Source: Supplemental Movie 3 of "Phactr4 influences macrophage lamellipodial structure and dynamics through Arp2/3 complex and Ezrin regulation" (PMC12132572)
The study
The authors lower Phactr4, a protein known to bind protein phosphatase 1 and actin monomers, with siRNA in cultured mouse bone marrow-derived macrophages, and test what it does in cell shape, migration, phagocytosis and movement of the cell edge.

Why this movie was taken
It is an example of the recordings used for kymographs, which track the position of the cell edge over time. Left panel: macrophage given non-targeting control siRNA (siControl). Right panel: macrophage given Phactr4 siRNA (siPhactr4). Both are on fibronectin-coated glass. The images are 100x DIC, transmitted light with no fluorescent marker. By the methods, one frame was taken every 3 s for 5 min, which fits the 101 frames; no clock is printed. The white bar in each panel is 10 µm.

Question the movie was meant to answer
How does the leading edge move over time in control cells and in Phactr4-knockdown cells, and does it differ between them?

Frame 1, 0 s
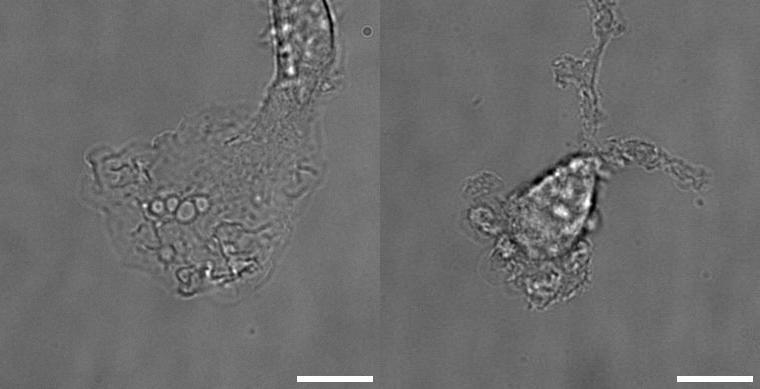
A macrophage crawls by polymerising branched actin against the membrane at its front, pushing out a thin lamellipodium. Integrins grip the fibronectin beneath it, while myosin contraction and filament disassembly pull the network back. Membrane that lifts instead of adhering folds into ruffles, which can close into macropinosomes. Phactr4 could tune this cycle, because it binds both actin monomers and PP1. In neural crest cells, its PP1 partnership favours active, dephosphorylated cofilin, which severs old filaments and restores monomers. The experiment asks whether losing Phactr4 changes how the edge advances and retracts.

The control cell is polarised: its thick body tapers into a fan-shaped lamella about 30 µm wide, with a thin, smooth rim ahead of curved dorsal ruffles. The cluster of round, clear vesicles behind them is probably macropinosomes, though their origin was not filmed.

The knockdown cell has a compact, thick body with several small, crumpled lobes at one end instead of a single broad sheet, plus a faint thin veil beside them. Two long, narrow processes leave the opposite end, and could be retraction tails or independent protrusions. This suggests divided or poorly spread protrusion, but one cell per condition in a single frame cannot establish a Phactr4 effect, and edge dynamics are still unknown.

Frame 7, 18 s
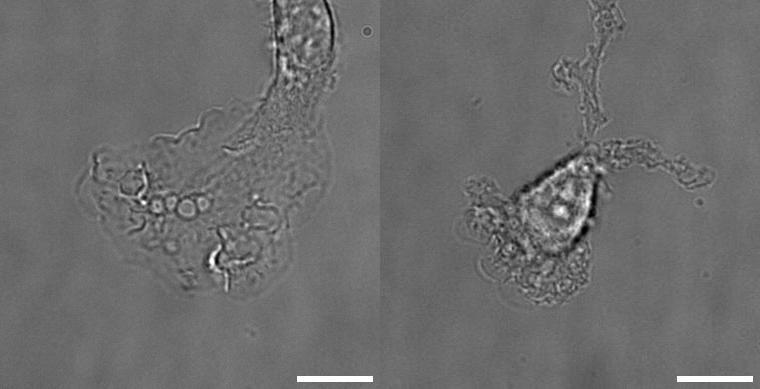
Both macrophages keep remodelling actin at their fronts within seconds, but neither front makes a large net advance. In the control cell, the crumpled ruffles near the front gather into one sharp, steep fold by about 9 s. It lies farther behind a rim that has barely moved, consistent with actin flowing rearward as new filaments assemble at the edge. One flank, the concave border toward the neck, becomes scalloped, while the opposite flank creeps outward by up to about 1 µm, so sectors of the sheet behave differently. Ring-like folds appear, but none is seen sealing; the vesicle cluster stays put.

In the knockdown cell, the crumpled lobes lose their distinct folds and merge into a finely wrinkled apron by 12-18 s, while a thin veil beside it already spreads by about 1-1.5 µm. The cell can therefore still protrude and flatten membrane, so the earlier "divided" front was partly transient. Both narrow processes persist, and the tip of one edges slightly outward, suggesting it is not simply a retracting tail. Phactr4's contribution cannot yet be judged.

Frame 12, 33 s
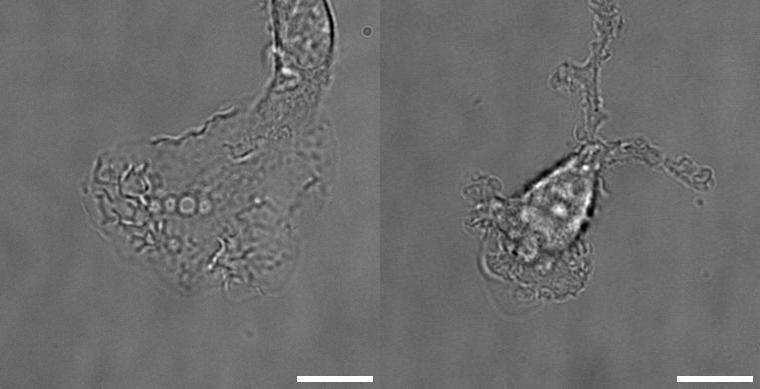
Both macrophages keep turning over their front actin, but local protrusion is now clearest in the knockdown cell. Its faint veil spreads roughly 1-2 µm beyond the wrinkled apron, while a curved fold sharpens behind one side of it. The veil is probably a thin new lamellipodium, with the fold marking membrane that lifted or was swept back. A neighbouring lobe rounds up separately, so the front remains subdivided. A round, vesicle-like structure appears at the body's front margin by 30 s, possibly a macropinosome, although closure is not resolved. Both narrow processes persist.

In the control cell, the steep fold shrinks into short, branching wrinkles, and similar wrinkles multiply beside the vesicle cluster, suggesting that ruffles are collapsing and reforming locally. The scalloped flank pulls into a straighter, thicker border, probably under contractile tension, while the opposite flank gains about another 1 µm.

Reduced Phactr4 therefore does not prevent rapid protrusion in this cell; whether such veils persist is still unknown.

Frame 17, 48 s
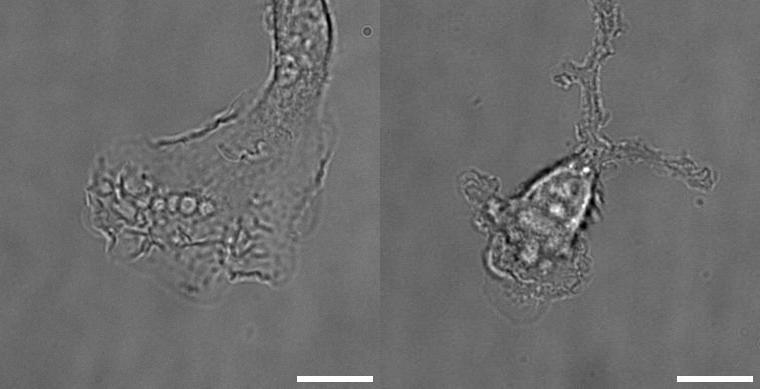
Both macrophages keep assembling actin at their edges, but the control cell now folds parts of its rim back. At the front corner near the branching wrinkles, the margin thickens from about 39 s into a steep ridge and sits roughly 1-1.5 µm farther in by 48 s, probably because its lamellipodium lost grip and rearward flow outran assembly. The flank that had been creeping outward also raises a sharp fold by 42 s, with a thin veil still outside it, so its advance gives way to ruffling. The opposite border stays thick and smooth, as expected under tension. The vesicle cluster is nearly fixed.

The knockdown cell's veil persists but gains at most about 0.5 µm, so its spread has slowed rather than reversed, while the fold behind it thickens. The side lobe elongates by about 1 µm, and a side branch on one narrow process shrinks. The round structure at the body's front persists without clearly resolving as a vesicle. Knockdown has not made this veil short-lived so far.

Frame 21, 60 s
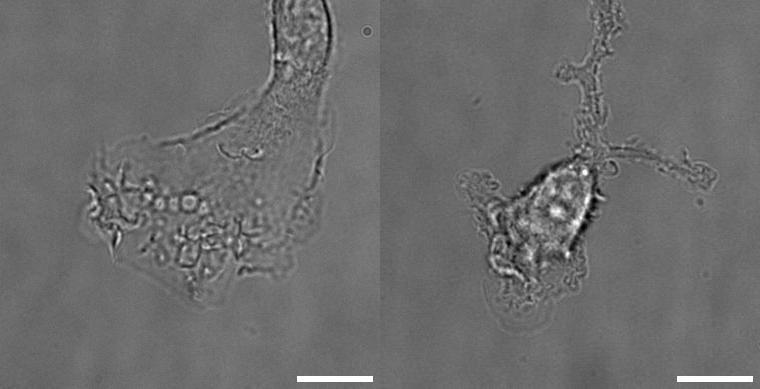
Both macrophages are pushing their fronts out while folding membrane just behind them. In the knockdown cell, the veil that had slowed advances again by about 1-1.3 µm in 12 s, keeping a smooth, rounded rim. Actin assembly there probably outpaces rearward flow once more, so the slowdown was a pause. The wrinkled apron edges outward behind it, and the fold at its side thickens. A second, small rounded protrusion grows from the body beside the base of one narrow process, either a bleb or a tiny ruffle, while that process thins near its base. The round structure at the body's front fades, weakening the macropinosome reading.

In the control cell, the middle of the front gains about 1 µm while the long fold behind it breaks into a mesh of short, interlocking ruffles by 54 s. The ridge at the front corner shortens, with a thin veil outside it. One vesicle at the end of the cluster looks smaller, though focus could contribute. Both cells thus protrude at comparable local speeds here, the knockdown cell over a narrower front.

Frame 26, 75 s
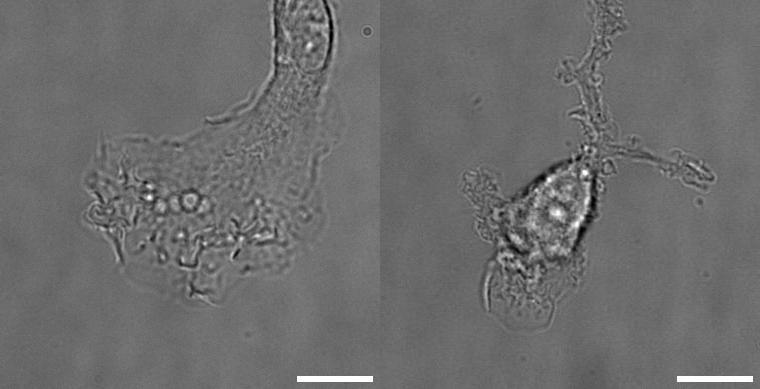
Both macrophages now lift and rearrange membrane more than they advance. In the knockdown cell, the veil stops gaining ground at about 60 s, after its rim has moved out 4-5 µm in one minute. One side of its rim sharpens into a steep fold from 69 s and the front becomes more angular, while wrinkles spread into the formerly smooth veil. Its lamellipodium has probably lost grip along that side, letting actin assembly raise membrane instead of extending it, but it has not collapsed. The thick fold at the body's front flattens into smaller ones. One narrow process grows a side spike, and the tip of the other opens into a loop, so both still remodel.

In the control cell, the concave border raises a curved flap near the neck from about 66 s, so the tense edge described earlier can also ruffle. On the opposite flank the fold fades while a thin veil spreads up to about 1 µm beyond it. The curved dorsal ruffle dissolves by 69 s, and corner ruffles curl into a loop, with no closure resolved. The middle front stalls.

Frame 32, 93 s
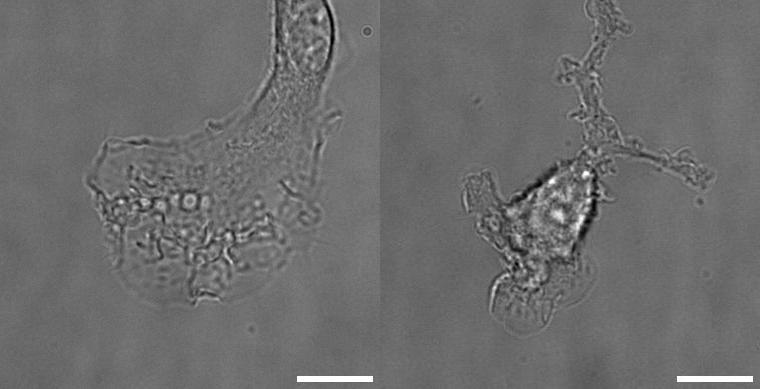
Both macrophages keep moving protrusion to new sectors of the edge. The knockdown cell opens a second veil on the side of its front opposite the steep fold: from about 84 s a smooth rim spreads roughly 1.5 µm beyond the wrinkled apron. Actin assembly has probably restarted there, while the older veil gains at most about 0.5 µm and its fold shifts inward and curls at the top. The side lobe also flattens, then raises a sharp outer edge by 93 s, and thin membrane widens where the narrow processes meet. At one process tip, the loop narrows and closes up.

In the control cell, the flap near the neck subsides by about 81 s. The ruffled front corner beyond the vesicle cluster breaks its loop into small ruffles and draws in by about 1.5 µm, so lifted membrane there is being withdrawn. The concave border thickens. On the opposite flank, the veil that had been spreading lifts into steep folds from 87 s, so its gain was short-lived. The lower front fills out into a smooth arc, advancing about 1 µm beside a persistent rim ruffle. Reduced Phactr4 still permits new lamellipodia to start in this cell.

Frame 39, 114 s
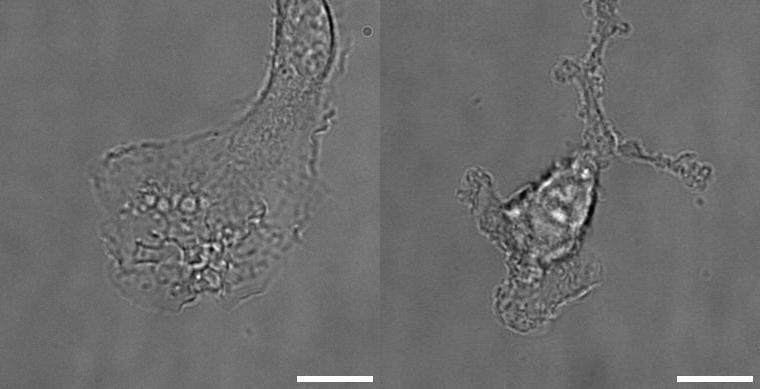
Both macrophages recycle raised membrane into flatter sheet while starting folds elsewhere. In the knockdown cell, the steep fold on the older veil softens by about 99 s and the veil crumples, its tip slipping back slightly. The newer veil gains roughly 0.5-1 µm more, and the cleft between the two fills in, so the front becomes one wrinkled apron. By 108 s a straight, steep fold runs along the newer rim: protrusion has again given way to ruffling, probably as adhesion there weakens. The side lobe's sharp edge also crumples, while the web where the narrow processes join narrows, suggesting tension along them.

In the control cell, the probable nucleus, almost still for the first minute, has now moved about 1 µm toward the lamella at roughly 1.5 µm/min: the thick body is being carried forward. The box-shaped ruffle at the rim shrinks and joins the mesh by 114 s, as rearward flow would predict, with no sealed vesicle resolved. The front beside it advances about 1 µm before a new rim fold appears. The corner that was withdrawing loses another 1 µm as its folds flatten. In both cells, new sheet readily turns into ruffles.

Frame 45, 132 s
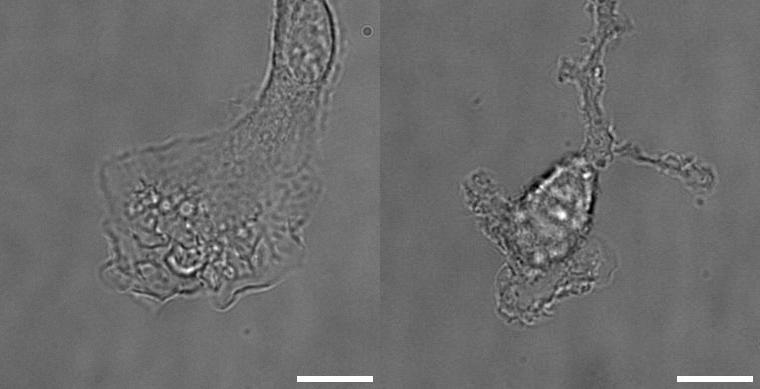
Both macrophages restart thin protrusions beside ruffles that are folding back. In the knockdown cell, a very thin, smooth veil appears beyond the newer apron by about 120 s and spreads roughly 2 µm past it by 132 s. The straight fold along that rim meanwhile breaks into short wrinkles and slips inward, and the older veil's tip retreats about 1 µm. Actin assembly has probably resumed at this rim, so the earlier ruffling was a local pause. A loop on one narrow process collapses into an angular spur.

In the control cell, the ridge on the front corner flattens as that corner pulls in by about 1-1.5 µm. Farther along the front, a fold sharpens by 120 s, then a thin lobe spreads outside it by 126 s. The central mesh curls into a cup-like ruffle about 4 µm across, a better macropinocytic candidate than earlier loops, though still not visibly sealed. The lower rim lifts into a steep ridge. Both cells pair local advance with nearby retraction, so net gain stays small.

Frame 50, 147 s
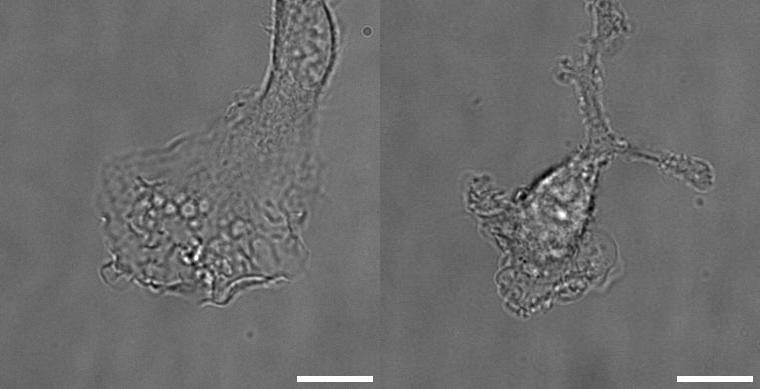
Both macrophages shift from extending membrane to folding and gathering it. In the control cell, the cup-like ruffle contracts from about 4 µm to a compact, irregular knot by 147 s. It may have closed into a macropinosome or simply crumpled; because no round vesicle remains in its place, collapse fits at least as well. The lower rim draws into a nearly continuous steep ridge and its pointed tip slips back by 1-2 µm, so the thin lobe there did not last. The corner between this rim and the opposite flank instead squares out by about 2 µm, so actin assembly continues there. A small curved flap rises again near the neck from about 138 s.

In the knockdown cell, the older veil's rim retreats about 1.5 µm and crumples, so the large early protrusion is now being withdrawn. The newest veil keeps its smooth rim but gains little, and a fold sharpens along one side, probably where grip is weakening. The thick body's front border blurs as grainy cytoplasm extends toward the apron. A small fold or bleb appears beside the side lobe by 138 s. One narrow process thins to a straight shaft with a swollen tip, suggesting tension.

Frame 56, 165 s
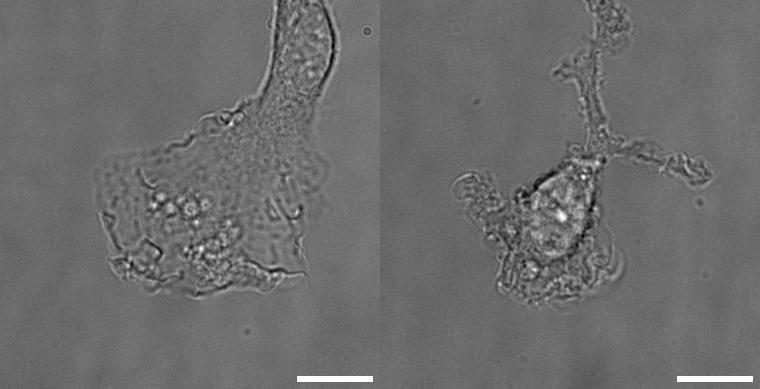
Both macrophages pull in parts of their fronts while membrane folds and protrudes elsewhere. In the knockdown cell, the front beneath the older veil crumples and retreats another 1.5 µm, returning close to where it began. The newer veil's smooth rim breaks into curled folds from about 156 s, with a blurred crescent outside it, probably membrane lifted out of focus as adhesion weakens. That veil lasted roughly 30 s before ruffling. The side lobe meanwhile extends about 1-1.5 µm, so actin assembly continues in another sector. The thick body's front border sharpens again, and a round structure reappears just ahead of it by 165 s, a possible macropinosome with no closure seen.

In the control cell, the compact knot loosens into a granular cluster, which favours crumpling. A smooth ring about 2 µm across stands out nearby at 150-156 s, then gives way to wrinkles, so it was a small vesicle that became hidden or a brief fold. The side of the fan beyond the vesicle cluster becomes scalloped; its corner pulls inward about 1 µm and raises a steep ridge and a box-shaped ruffle, while the opposite corner pushes out a short point. The nucleus has now advanced about 2.5 µm. Ruffling spreads from the neck along the concave border.

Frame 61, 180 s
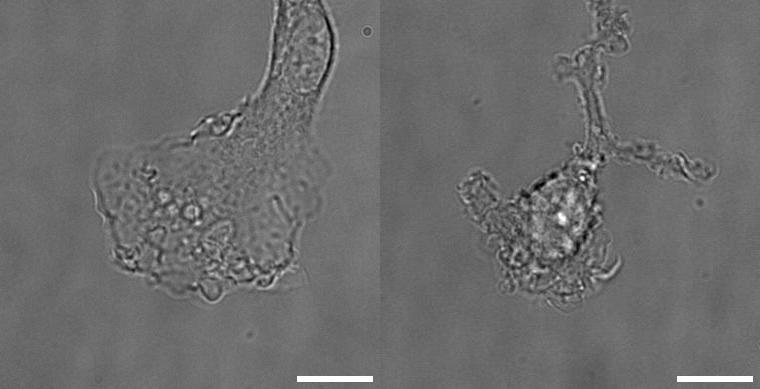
Both macrophages are again restarting protrusion beside membrane that is folding back. In the knockdown cell, a thin, rounded veil becomes distinct beyond the crumpled front from about 171 s, gaining up to about 1 µm, so actin assembly has probably resumed where the edge had just retreated. The blurred crescent beside it sharpens into a steep, curved fold instead of spreading. The round structure ahead of the body breaks into wrinkles, so it was more likely a ruffle loop than a macropinosome. The side lobe stops extending and crumples, pulling in slightly, while small rounded buds form along one narrow process and near its base.

In the control cell, the ridge on the scalloped side flattens as a smooth rim spreads at that corner, and a rounded lobe about 1 µm long pushes from the lower front. The opposite corner's point breaks into small ruffles and begins to pull in, leaving a thin strand outside it, possibly a retraction fibre. Folds near the neck gather into a raised loop. Beside the granular cluster, a lens-shaped ruffle about 3 µm long opens with a smooth border from about 171 s; such a fold could close into a macropinosome, but sealing is not resolved.

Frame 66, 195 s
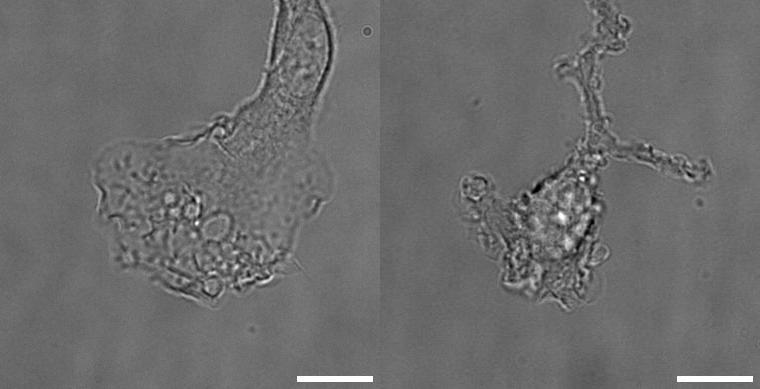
Both macrophages now curl raised membrane into rounded forms. In the control cell, the lens-shaped ruffle rounds up by about 186 s into a smooth-bordered oval, roughly 3-4 µm across, which persists to 195 s. It has probably closed into a macropinosome, though sealing itself is not resolved. The largest older vesicle is still separate beside it, so the oval did not form simply by swelling of that vesicle. The opposite flank spreads about 1-1.5 µm before its rim folds, but the corner below it collapses by about 2 µm, probably because its edge lost grip and was pulled back. The scalloped side wrinkles and notches inward. The loop near the neck tightens, and the concave border becomes straighter.

In the knockdown cell, the newest veil loses its rounded rim by 186 s and crumples into points, so this protrusion was brief. The steep curved fold bends into a small loop by 195 s. The side lobe's tip rounds into a bulb about 3-4 µm wide, while a faint veil spreads near its base. One narrow process straightens, probably under tension.

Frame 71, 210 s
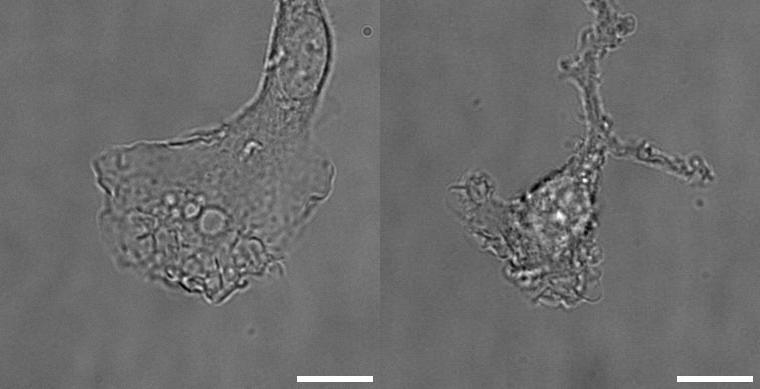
Both macrophages fill in recessed stretches of edge with new thin sheet. In the control cell, the notch in the scalloped flank disappears as a smooth rim advances about 1.5-2 µm by 210 s, probably from renewed actin assembly there. The oval beside the vesicle cluster becomes rounder and clearer, about 3.5 µm across, and shifts about 1 µm toward the body, strengthening the macropinosome reading, though sealing was never resolved. Ruffles spread through the front around it. The loop near the neck flattens into a straight, thick concave border, while a short, curved dorsal ruffle rises just inside it from about 201 s. The opposite flank stops advancing and its rim steepens, and the collapsing corner below it loses about another 1 µm.

In the knockdown cell, a thin veil spreads around the side lobe's bulb, reaching roughly 1.5-2 µm past it with a small spike by 210 s. The faint veil at the lobe's base becomes a wrinkled apron joining it to the main front, so these protrusions are less separate than before. A bright, steep fold stands up where that apron meets the front at about 200-207 s, then flattens. The small loop crumples beside a thin, rounded veil, and the front tip hardly advances.

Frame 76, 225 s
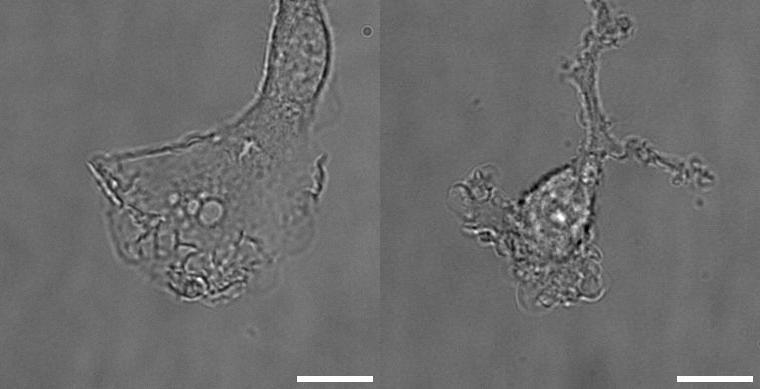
Both macrophages pull in some sectors of their fronts while new, very thin sheet starts beside them. In the control cell, the scalloped flank that filled its notch retreats about 1.5-2 µm, so that gain lasted only seconds. The corner above it instead extends slightly and raises a straight, steep fold from 216 s, probably membrane lifted as grip fails. The opposite flank's rim also folds sharply and slips back about 1.5 µm, with a faint veil appearing lower along it by 222 s. The front's pointed ridge breaks into a ring-like ruffle behind a thin new rim. The clear oval keeps its smooth border, shrinks slightly and shifts about 1 µm toward the body, as an internalised macropinosome would.

In the knockdown cell, a smooth, rounded veil emerges from one side of the front by 222-225 s, spreading about 2 µm, while the older veil opposite it thickens at its rim. The side lobe's veil rounds out, but its lower border curls into loops. Rapid protrusion continues in several small sectors.

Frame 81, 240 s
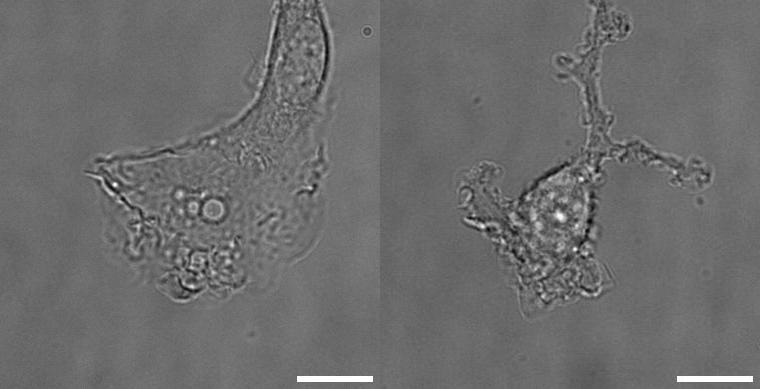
Both macrophages spread thin sheet from one sector while the membrane of another gathers. In the control cell, the opposite flank reverses its retreat: from about 231 s a broad, smooth veil spreads roughly 1-1.5 µm, leaving the former rim fold shrunken inside it. Actin assembly there has probably regained the lead over rearward flow. The corner fold lengthens along the scalloped flank, while the front's scattered ruffles gather into a compact cluster of loops by 237 s, possible macropinocytic cups with no closure resolved. The short dorsal ruffle near the neck dissolves into fine wrinkles. The clear oval stays round and shrinks slightly, still fitting an internalised macropinosome. The nucleus has now moved nearly 5 µm toward the lamella.

In the knockdown cell, the side lobe's rounded veil pulls in about 1-1.5 µm and crumples. Its newest veil instead extends about 1 µm and becomes a pointed corner of the main front, while on the other side an angular rim spreads up to about 1 µm outside the older veil's folded edge. A side spike on one narrow process swells into a looped bud, and the other's tip rounds out, so both remain active.

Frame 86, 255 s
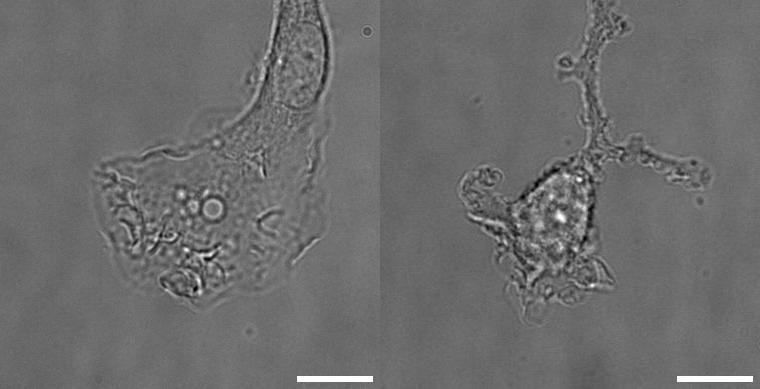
Both macrophages convert folded membrane back into thin sheet, and the control cell does so over a longer stretch of edge. Its corner fold breaks into short, curved ruffles by about 252 s as a smooth rim spreads roughly 1.5-2 µm along the scalloped flank, and the lower front pushes out a rim about 1 µm. A faint veil grows beyond the concave border near the neck from about 246 s, while that border turns thinner and wavy, so tension there has probably eased. On the opposite flank, the broad veil raises a straight, steep fold from 246 s and stalls. The loop cluster reduces to one large cup with no closure resolved; the clear oval is unchanged.

In the knockdown cell, the pointed corner rounds into a thin lobe gaining under 1 µm, while the apron beside it breaks into small loops. The angular rim on the other side sharpens into a folded triangle with little advance, and the side lobe's tip curls into a hook. Its protrusions stay small and divided.

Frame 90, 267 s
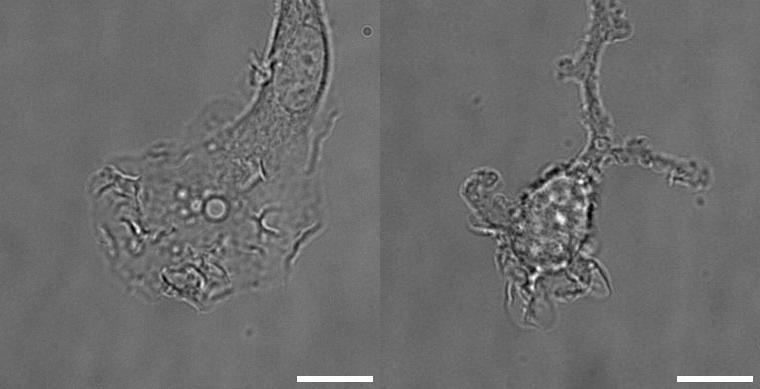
Both macrophages shift their edges between thin sheet and folds, with little net advance. In the control cell, the wavy concave border flattens by about 261-267 s into a faint, irregular rim, with the thin veil still beyond it, consistent with the earlier loss of tension. The scalloped side's upper corner bulges about 0.5-1 µm while folds curl inside it. On the opposite flank, the stalled veil's fold lengthens and bends near the rim, and a separate straight fold rises toward the neck from 261 s, so ruffling replaces spreading there. The large cup crumples without visible closure; the clear oval remains stable.

In the knockdown cell, the thick body's front border sharpens and rounds by 264-267 s, probably as cytoplasm pulls back from the apron. The folded triangle opens into a curved lobe, while the thin front lobe widens by roughly 1 µm but barely lengthens and raises folds along one side. A small ring appears where the narrow processes meet, a vesicle or looped fold. Local protrusion continues, still in separate, narrow sectors.

